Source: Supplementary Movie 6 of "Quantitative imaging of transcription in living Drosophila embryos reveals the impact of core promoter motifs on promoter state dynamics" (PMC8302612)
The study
The authors put different short (100 bp) core promoters, natural or mutated, in front of the same MS2 reporter gene at the same genomic site, and film living early Drosophila embryos to test how the promoter motifs TATA box and Initiator (INR) affect transcription.

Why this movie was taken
It is the example for the transgene snaE<kr-INR1 (label in frame): the snail distal enhancer drives the kruppel promoter with its INR replaced by the start-site region of the snail promoter, followed by 24 MS2 loops and yellow. Its comparison is the unmutated kr promoter, filmed separately. Red is His2Av-RFP (nuclei); green is MCP-GFP, which binds MS2 loops in new RNA, so a bright green spot marks a transcription site. Single panel, ventral side, centred on the presumptive ventral midline; stacks of 30 planes 0.5 µm apart, every 3.86 s. The movie covers nuclear cycle 14, beginning at mitosis; the printed clock (h:min:s) runs from 00:00:00 to 00:55:46. No scale bar.

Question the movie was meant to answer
When, in which nuclei and how strongly is the reporter transcribed from this mutated promoter during nuclear cycle 14?

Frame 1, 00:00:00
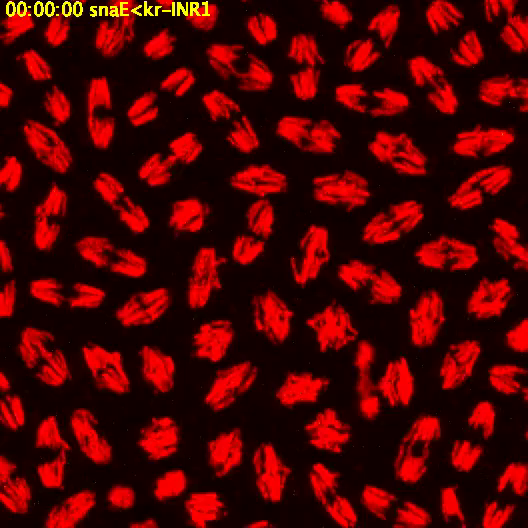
This is the ventral surface of a syncytial embryo, where nuclei divide beneath the plasma membrane in shared cytoplasm and have no cell membranes between them until nuclear cycle 14. In ventral nuclei, Dorsal and Twist normally act on the snail enhancer to drive transcription in the future mesoderm. Here that enhancer acts through a kr core promoter, where the general transcription machinery assembles with Pol II. Its INR, the start-site motif contacted by TFIID, has been swapped for snail's, so the experiment probes how this short sequence affects the timing and strength of transcription. MCP-GFP will report nascent RNA at the locus.

At this moment the nuclei are completing the thirteenth division. His2Av-RFP shows condensed chromosomes, with sister sets pulling apart and arms trailing toward the former midplane. Division is nearly but not perfectly synchronous: many upper nuclei have well-separated sets, while several lower central ones are still ragged, compact masses at metaphase or early anaphase, consistent with a mitotic wave. One figure has two rounded masses joined by a chromatin strand, probably a faulty segregation. No MCP-GFP spots are visible, as expected, since mitotic condensation generally halts transcription and nascent transcripts are lost, so each daughter must restart the reporter.

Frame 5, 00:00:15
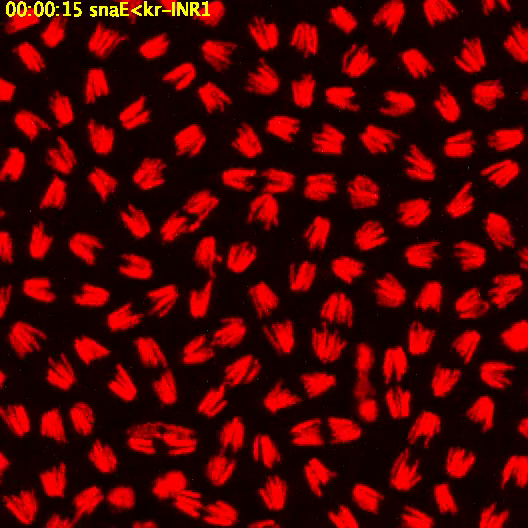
The last nuclei to enter anaphase have now split their chromosomes, so almost the whole field has committed to separation within 15 seconds. The lower central figures, compact at the start, opened by 7 seconds and are mostly paired daughter sets now, while those ahead of them have moved further apart. Anaphase is known to begin when APC/C triggers cohesin cleavage; spindle microtubules then draw centromeres poleward, which explains the arms trailing toward the midzone. The lower nuclei keep their lag, supporting a mitotic wave through the shared cytoplasm.

One central pair keeps a chromatin thread between its sets, probably lagging or entangled arms. By contrast, the two rounded masses I called a faulty segregation barely moved, so they are more likely left from an earlier failed division than part of this anaphase. A few smooth, rounded nuclei near the lower edge also did not divide.

No MCP-GFP spots appear, as expected while chromosomes remain condensed.

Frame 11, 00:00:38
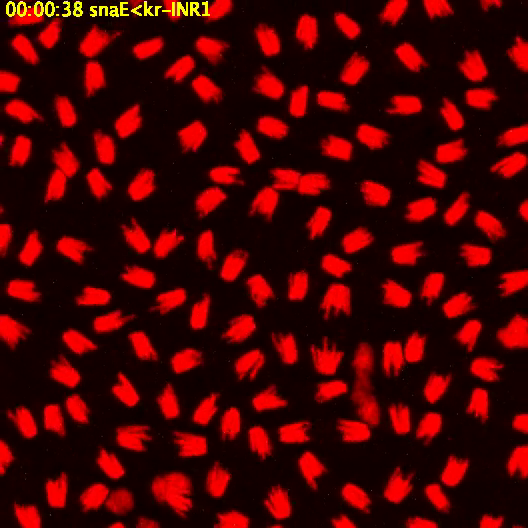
The dividing nuclei are passing through late anaphase. The sister chromosome sets of the last pairs to split have moved well apart, and in many sets His2Av-RFP has drawn into shorter, denser blocks as the trailing arms catch up with the centromeres. Spindle elongation, with microtubules sliding apart at the midzone, probably drives much of this late separation. It spaces daughters through the shared cytoplasm, so some now lie nearer a neighbour's chromosomes than their own sister's. Near the lower edge, one daughter set is carried right onto a rounded nucleus that did not divide, and from 0:23 the two overlap.

The central pair's chromatin thread thinned, parted and withdrew within about 15 seconds, which favours briefly entangled or late-resolving arms over a lasting bridge. Two broad sister sets below the centre still trail several separate arms, so they lag or perhaps carry extra chromatin.

The undivided double mass is becoming dimmer and more diffuse, as is another rounded nucleus near the lower edge. They may be sinking inward, as defective nuclei are known to do, or decondensing. MCP-GFP still shows no transcription sites.

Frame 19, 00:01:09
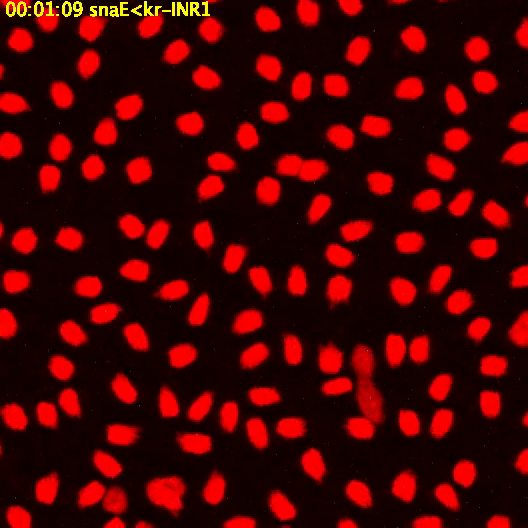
The daughter nuclei are moving from late anaphase into telophase. In about 30 seconds nearly every chromosome set draws in its arms and becomes a smooth, compact oval, with the upper field rounding first and lower sets keeping tapered ends longer, as the mitotic wave predicts. Falling Cdk1 activity and phosphatases are known to permit this, with chromosomes sticking into one mass as nuclear envelope begins to re-form around them; the envelope itself is unlabelled here.

The lagging broad sisters below the centre pulled in their separate arms, leaving only short tips, which argues for delay rather than lasting missegregation. Near the centre, two sets met with their arms pointing away from each other, so they are neighbours whose spindle poles converged, not sisters. They briefly overlapped but now appear as two abutting masses.

The undivided double nucleus stays dim but has a clearer outline, which slightly favours decondensed chromatin over progressive sinking. Chromatin elsewhere remains dense, and MCP-GFP shows no restart of transcription.

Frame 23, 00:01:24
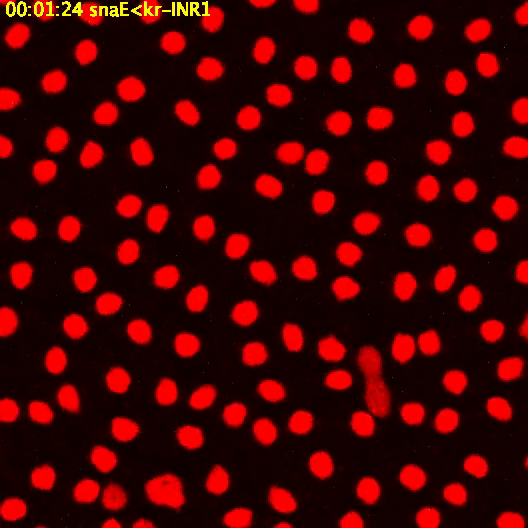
The daughter nuclei are finishing telophase: chromosome sets that were tapered ovals have become smooth and nearly round, even in the late central region, with only a few lower nuclei still pointed. The last arms have been gathered in, and nuclear envelopes are probably closing around them. His2Av-RFP stays dense and uniform and the nuclei have not clearly swollen, so import-driven expansion has little visible effect yet.

The nuclei also shift together upward, farther in the earlier-dividing upper field than near the lower edge. Collective nuclear flow is known to follow mitotic waves, through spindle elongation and cortical cytoskeletal forces, and probably contributes here; whole-embryo drift cannot explain the uneven part.

The two abutting neighbours now have a narrow gap, so they had not fused. Microtubule asters probably help space them. The dim double nucleus persists. The large, irregular, pitted mass near the lower edge is not one giant nucleus: it is the daughter set that was carried onto an undivided nucleus, with the two still overlapping. MCP-GFP still shows no transcription sites.

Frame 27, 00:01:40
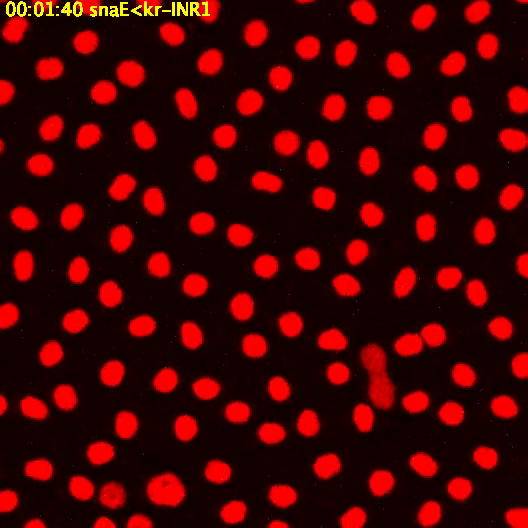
The daughter nuclei are reshaping as they leave telophase. The remaining points on lower nuclei, including the one beside the large pitted mass, have rounded off, so arm gathering is essentially complete there. Meanwhile, several upper nuclei have stretched progressively from near-round into ovals, one with a slight waist. Their long axes differ, so neither drift nor one field-wide force explains this. Flattening of the chromosome mass across the old spindle axis, or local pulling by microtubules on the reforming envelope, could produce it. His2Av-RFP remains dense, and general swelling is not yet convincing.

The collective flow continues unevenly: upper-left nuclei still move upward while some lower-right ones shift mostly sideways. Two neighbours beside the dim double nucleus have come together and now touch, though their outlines stay distinct, so this is crowding rather than fusion.

The pitted mass becomes smoother and rounder as the daughter set and the undivided nucleus it overlaps both round up, probably each restoring its own envelope; their overlap hides the boundary between them. MCP-GFP still shows no transcription sites.

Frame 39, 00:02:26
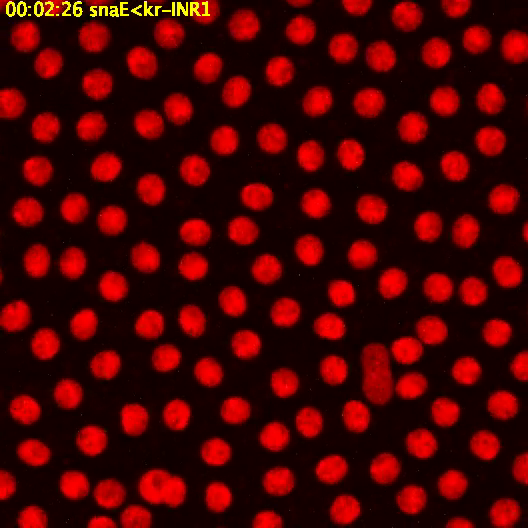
The daughter nuclei are entering interphase of cycle 14: their chromatin is decondensing and they are swelling. Within about 45 seconds the dense ovals become larger, rounder discs, their area growing by about a third, and His2Av-RFP changes from uniform and saturated to dimmer and mottled. The same histone is spreading through a growing volume, probably as re-formed nuclear pores import protein and water follows. Upper nuclei dim and mottle by 2:03 while many lower ones stay dense until about 2:11, so mitotic exit follows the same wave as division. The earlier stretching was transient, as import-driven swelling would tend to round the nuclei out.

The undivided double nucleus loses its waist and becomes one smooth rod, favouring a shared envelope over two touching nuclei. The overlapped pair near the lower edge now shows its two members as separate lobes, the larger probably the undivided nucleus and the smaller the daughter that landed on it. The touching neighbours beside the rod have moved apart slightly.

MCP-GFP shows no convincing transcription sites yet. Chromatin is now opening, but Pol II must still be recruited and nascent MS2 RNA must accumulate.

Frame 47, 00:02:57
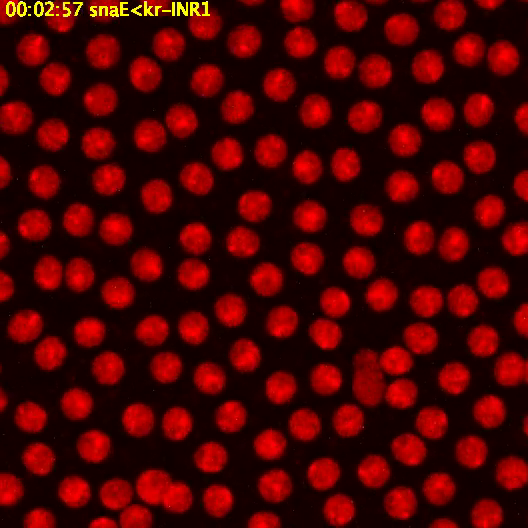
The daughter nuclei continue decondensing into interphase of cycle 14. Their His2Av-RFP signal dims further and breaks into denser patches against a paler background, while most remaining ovals become rounder and slightly larger. Continued protein import probably drives this swelling. The patches may be chromatin that opens later, such as pericentromeric heterochromatin, but nothing here identifies it.

The nuclear flow has reversed: upper nuclei move back downward, farther than lower ones, while left and right nuclei drift inward. A return flow is known after these divisions, when spindle pushing ends and the cortical cytoskeleton recoils, though some drift may add to it.

The rod-shaped nucleus grows fainter and is indented where its neighbours now press against it, consistent with crowding and perhaps sinking. Near the lower edge, the undivided nucleus and the daughter that landed on it round up into one large and one smaller lobe with a clear boundary, so they had overlapped without fusing.

MCP-GFP still shows no convincing transcription sites, so chromatin opening visibly precedes detectable reporter output.

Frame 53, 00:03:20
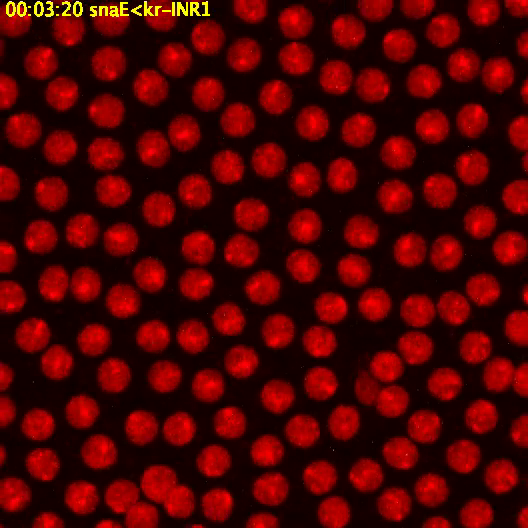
The embryo appears to be removing its defective nucleus from the cortex. The rod-shaped nucleus fades stepwise while its neighbours stay bright: its upper end dims first and is almost gone by 3:20, leaving a faint lower lobe between the two adjacent nuclei, which have edged into its space. Selective, one-end-first loss now favours sinking over the simple decondensation I preferred earlier, though chromatin breakdown is possible. In other fly embryos, DNA damage acts through Chk2 to inactivate centrosomes, releasing abnormal nuclei from the surface so they are excluded from the blastoderm; the cause here is unknown.

Healthy nuclei swell slightly, and many keep a denser His2Av-RFP focus within paler chromatin, perhaps clustered heterochromatin. The return flow continues, strongest in the upper field and weak near the lower edge, with both sides drifting inward. The two abutting lobes near the lower edge remain distinct.

MCP-GFP shows no persistent nuclear spot, so reporter transcription remains undetectable.

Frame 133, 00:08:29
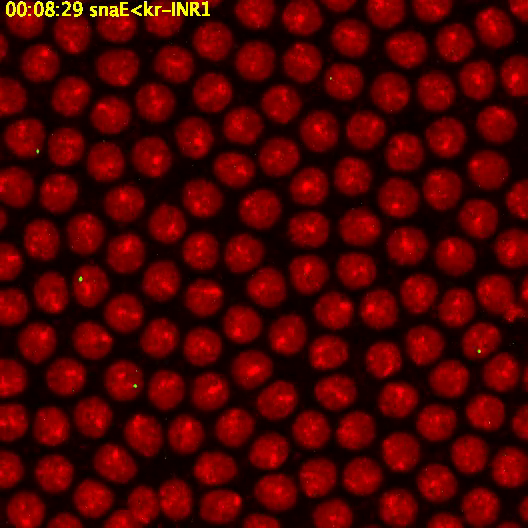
The reporter has begun to restart: individual ventral nuclei are now making enough nascent MS2 RNA for MCP-GFP to mark a transcription site. One nucleus toward the left has a weak site from about 6:10 that fades after about 7:35, while another nearby has one from 6:49 that brightens and is still there at 8:29, so both a short burst and sustained transcription occur this early. By 8:29 five nuclei have clear spots, about 4% of roughly 125. They are scattered rather than adjacent, although neighbours presumably share similar Dorsal and Twist levels. This suggests that promoter activation is a chance, rate-limited step at each locus, perhaps TFIID and Pol II assembly. Whether the swapped INR slows it needs the unmutated comparison.

Nuclei swell to fill more of the cortex, and their diffuse His2Av-RFP signal dims around brighter foci, probably clustered heterochromatin. Collective flow has largely settled and spacing has become more even.

The embryo keeps clearing abnormal nuclei. The rod-shaped one is gone by about 4:07; near the lower edge the large undivided nucleus fades out between about 4:40 and 5:45 and a second one breaks into a bright remnant by about 7:12. A nucleus at the right edge, probably another that failed to divide, turns granular and shrinks to a ragged remnant by 8:29. Several nuclei were therefore affected, in separate places.

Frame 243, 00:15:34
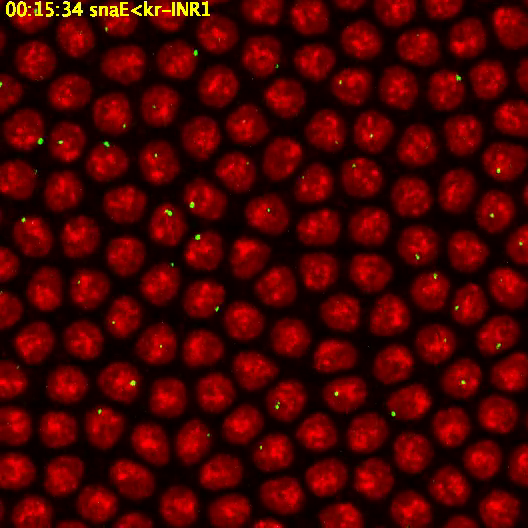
The ventral nuclei are recruiting the reporter one by one: about five nuclei had MCP-GFP sites at 8:29, roughly 25 by 12:05 and about 47 by 15:34, some two-fifths of the roughly 118 in the field. This gradual rise supports a slow, chance activation step at each locus, probably promoter opening or TFIID and Pol II assembly, rather than one simultaneous trigger. Several neighbours left of centre switch on close together, so activation is not strictly isolated, while the lowest rows are still mostly silent, by chance or perhaps because of weaker activator input.

Many sites brighten once on, including the early nucleus at the far left, as more polymerases probably load onto the gene. Output is discontinuous, however: one lower-right nucleus switches on by 10:48, peaks near 12:05, fades by 13:07 and is silent by 14:24, which fits a transcriptional burst. A few sites look double, possibly replicated sister chromatids. Other sites sit at nuclear margins, probably peripheral loci in nucleoplasm poor in His2Av-RFP.

The last abnormal nucleus of the lower-edge cluster slips under a neighbour, shrinks and is gone by about 12:20, leaving a gap in the nuclear array.

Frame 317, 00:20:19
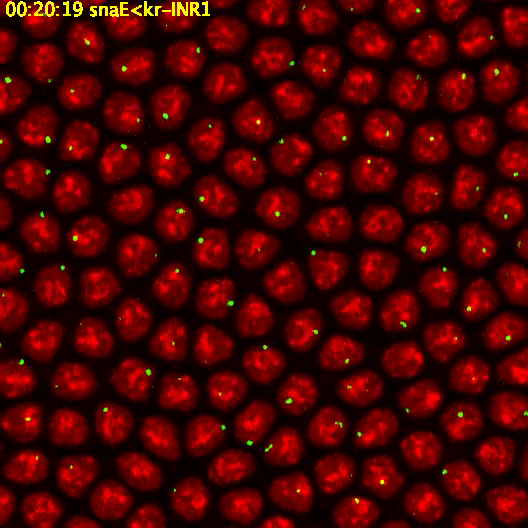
Recruitment to reporter transcription is now the main activity: nuclei with MCP-GFP sites nearly double from about 47 to about 87, around three-quarters of the field. Activation has spread to the lowest rows, where the typical first start comes about four minutes later than in the upper rows. The mitotic lag between them was only seconds, so it cannot explain this; slightly weaker activator input or chance could. A few adjacent nuclei right of centre remain silent among active neighbours, which still favours a slow, probabilistic step at each promoter.

Once on, loci strengthen quickly. Two adjacent nuclei below centre show faint sites at 18:00 and clear ones by 19:33, consistent with several polymerases accumulating on the gene. Other loci reinitiate: one lower central nucleus is faintly active at 15:34, undetectable at 17:14 and 18:00, then strong by 19:33. Thus silence can be temporary, as expected if the promoter switches between inactive and permissive states.

A lower central site becomes elongated by 18:47 and again at 20:19, probably because replicated sister copies are separating slightly.

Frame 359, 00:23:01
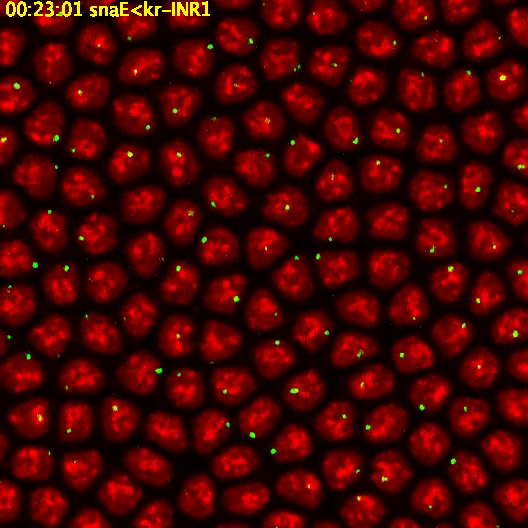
Recruitment is slowing as turnover at loci already recruited becomes more prominent: roughly 100 nuclei, about 85% of the field, now have MCP-GFP sites, up from about 87. New starts continue in scattered nuclei, and one member of the silent group right of centre has switched on while three beside it remain off.

In the lower right, two neighbouring nuclei change in opposite directions. The lower is silent until 21:13, gains a faint site by 21:36 and a clear one by 23:01, probably as successive polymerases fill the gene. The upper keeps a strong site until about 22:07, then nearly loses it by 23:01, as expected if initiation stops and the remaining polymerases finish and release their RNA. Such opposite switching in adjacent nuclei points to control at each locus rather than a shared change in Dorsal or Twist.

The elongated lower central site is compact again, so any sister-copy separation is reversible, or one copy has fallen silent.

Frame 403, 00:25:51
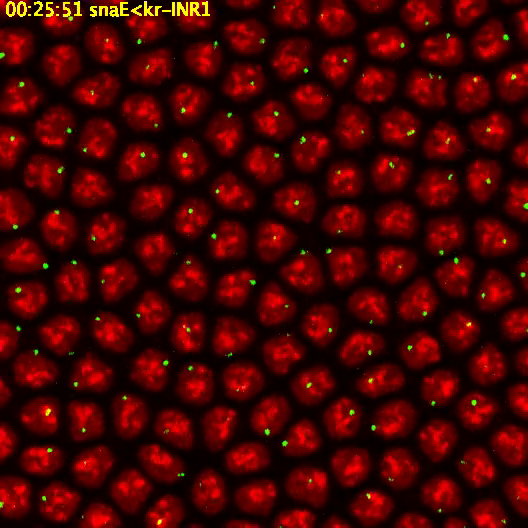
The field is approaching its ceiling of recruited nuclei, with roughly 107 now showing MCP-GFP sites (about nine-tenths), up from about 100. The remaining change is increasingly turnover at individual loci. Of the three silent nuclei right of centre, two now carry faint sites, which favours late activation over permanent inability to respond.

Late starters differ in strength. One lower-left nucleus gains a faint site at 23:25 and a clear one by 23:55, whereas its neighbour starts near 24:26 and stays weak, probably because initiation is infrequent. Beside them, a bright site weakens from 23:55 and is gone by 24:57, as expected when loaded polymerases finish without replacement. In the lower right, one site strengthens while the one below fades, so the locus-by-locus switching persists.

More sites now look double, including one in the upper right and the new lower-left one. This supports replicated sister copies that can transcribe simultaneously, although neighbouring RNA clusters could look similar.

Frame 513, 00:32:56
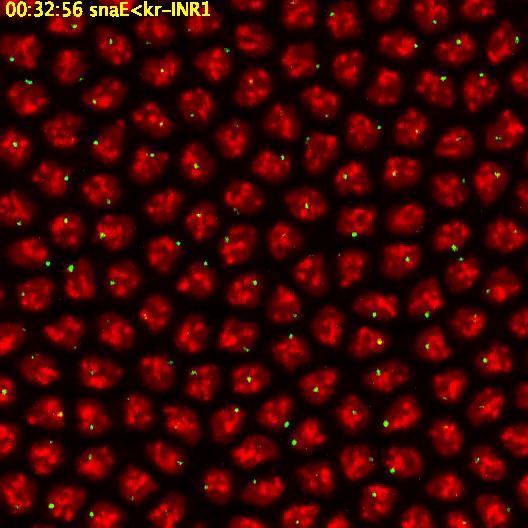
Recruitment has levelled off, and the ventral nuclei now mainly adjust output at loci already on. MCP-GFP sites remain in roughly 110 nuclei, about nine-tenths, and practically every nucleus that can be followed has been active at least once. Yet fewer sites are very bright and the mean signal per nucleus falls by about a fifth, which suggests less frequent initiation at many promoters. Bleaching is a less likely cause, because the signal stays level over the same minutes in the separately filmed unmutated kr embryo; depth could contribute.

Changes remain locus-specific. Right of centre, one former late starter drops out near 28:00, then strengthens from faint to bright by 32:00, while the strong sites in the nuclei just below persist and weaken only modestly after about 31:00. Its silent-group neighbour also becomes clear, whereas the third still has no convincing site. A central locus weakens by 29:20, nearly vanishes at 30:37 and is strong again at 31:46, consistent with a brief initiation pause followed by a new burst. In contrast, two adjacent loci below centre stay bright, so some promoters sustain initiation for minutes.

Many nuclei look narrower, with denser His2Av-RFP, probably because they are elongating inward during cellularization; depth and membranes are not visible here.

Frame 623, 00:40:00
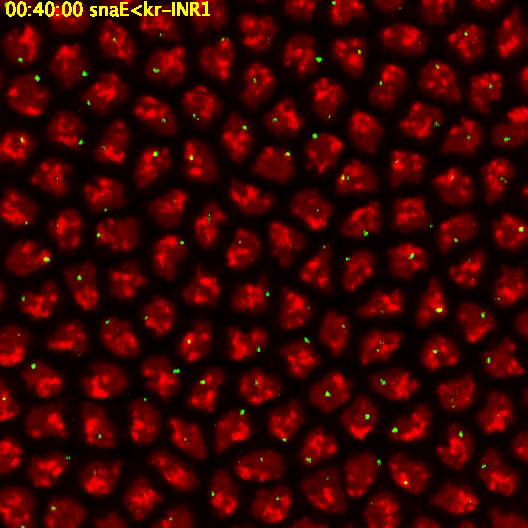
The embryo keeps most reporter promoters engaged, but each now alternates between stronger and weaker output. MCP-GFP marks roughly 100 nuclei, too close to the earlier 110 to claim many have shut off, though the mean signal per nucleus is a little lower again.

Below and right of centre, one locus falls to less than half its strength within about three minutes of 32:56 and stays weak to 40:00, while its immediate neighbour stays bright. Such different fates in adjacent nuclei still argue for promoter-level switching, with Pol II initiation slowing at one locus and continuing at the other. Two nuclei without clear sites at 32:56 gain weak ones by 40:00, so late starts or reinitiation remain possible. A persistently strong locus briefly resolves into two spots at 36:32, then looks single again, consistent with sister copies separating transiently.

Nuclei become more angular, some almost triangular, with bright His2Av-RFP patches beside paler nucleoplasm. Cellularization and cytoskeletal forces probably confine and reshape them, but membranes are unlabelled and no coordinated ventral constriction is evident; if anything, upper and lower nuclei spread slightly apart.

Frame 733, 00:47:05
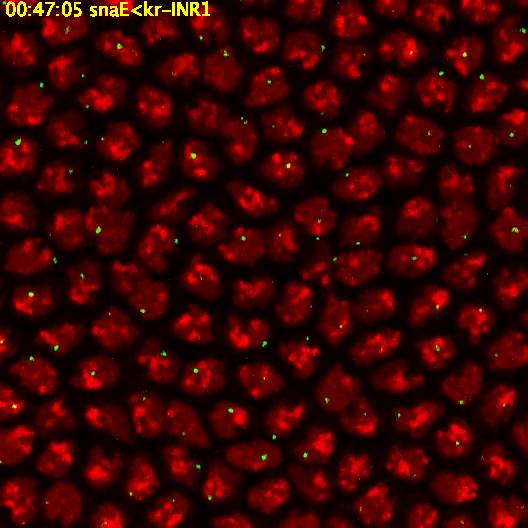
The ventral nuclei begin to draw toward the midline while still switching reporter output locus by locus. From about 43:30 upper nuclei creep down and lower ones up, reversing the slight spreading before it, and the pace rises after about 46:00; by 47:05 each side has moved about a quarter of a nuclear diameter. Opposite movement rules out simple drift, so this is probably the earliest tissue-scale sign of the ventral furrow, although membranes and myosin are unlabelled.

MCP-GFP marks about 90 nuclei, nearly three-quarters, and the mean signal has fallen further since 40:00, so more loci now sit in silent periods. In the lower left, one nucleus silent at 40:00 gains a site by 42:27 and is bright by 45:56. Its right-hand neighbour weakens, is undetectable at 44:46, then is strong again at 47:05, as expected if Pol II initiation pauses and resumes. The nucleus just above that one loses its site by 47:05. So even late in the cycle the promoter still permits both late starts and repeat bursts.

Several neighbouring nuclei now touch or overlap, including pairs left of centre, in the lower left and on the right. Some become broader, smoother and dimmer, while a triangular nucleus right of centre looks squeezed between its neighbours. They are probably shifting to different depths as cells lengthen and crowd; fusion is unlikely.

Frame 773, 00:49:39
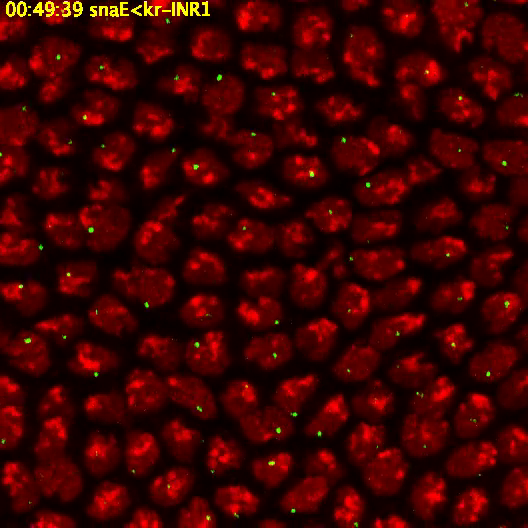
The ventral cells now move together much faster, which strengthens the case for ventral furrow formation. Upper nuclei shift downward and lower nuclei upward toward a line across the middle of the field, and the rate of narrowing roughly doubles after about 48:22. Nuclei to the right also spread rightward, and many central ones flatten along this line, which therefore probably marks the midline. In other embryos, Twist and Snail targets activate Rho and apical myosin, whose tension shortens the tissue mostly across the midline. Myosin and membranes are unlabelled, so apical constriction remains inferred. More nuclei overlap as they crowd, and the squeezed one right of centre stays pinched.

Reporter transcription continues through this movement, with MCP-GFP sites in about 70 nuclei, somewhat over half. In the lower right, one weak locus strengthens by 48:22 and remains bright. A neighbour becomes almost undetectable from 47:51 to 48:22, then returns by 48:53; such a brief gap could be an initiation pause or a detection effect.

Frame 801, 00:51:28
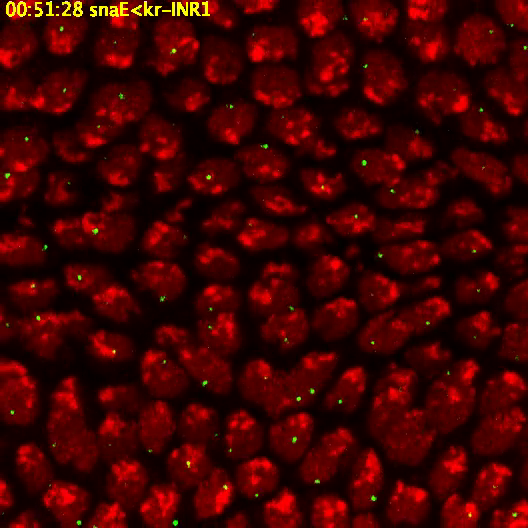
The ventral tissue is converging steadily toward its midline, strengthening the case for early ventral furrow formation. Upper nuclei keep moving down and lower ones up, while nuclei on the right move farther along the midline than those on the left. The tissue therefore narrows across the midline more than it lengthens along it, and the lengthening is already slowing, as expected if apical actomyosin tension meets more resistance along the embryo's long axis. Nuclei near the midline look flattened, and outer ones entering the field remain rounder. No open groove is visible yet.

Crowding worsens: in the lower right several nuclei overlap into a crescent, and the squeezed nucleus right of centre shrinks to a faint remnant. They are probably displaced to different depths; fusion or loss is less likely.

About half the nuclei still carry MCP-GFP sites, so reporter transcription and shape change coexist. One lower-right locus brightens at 49:55, then fades and is undetectable by 50:57, while a neighbour stays bright, consistent with local initiation stopping, though nuclear sinking could contribute.

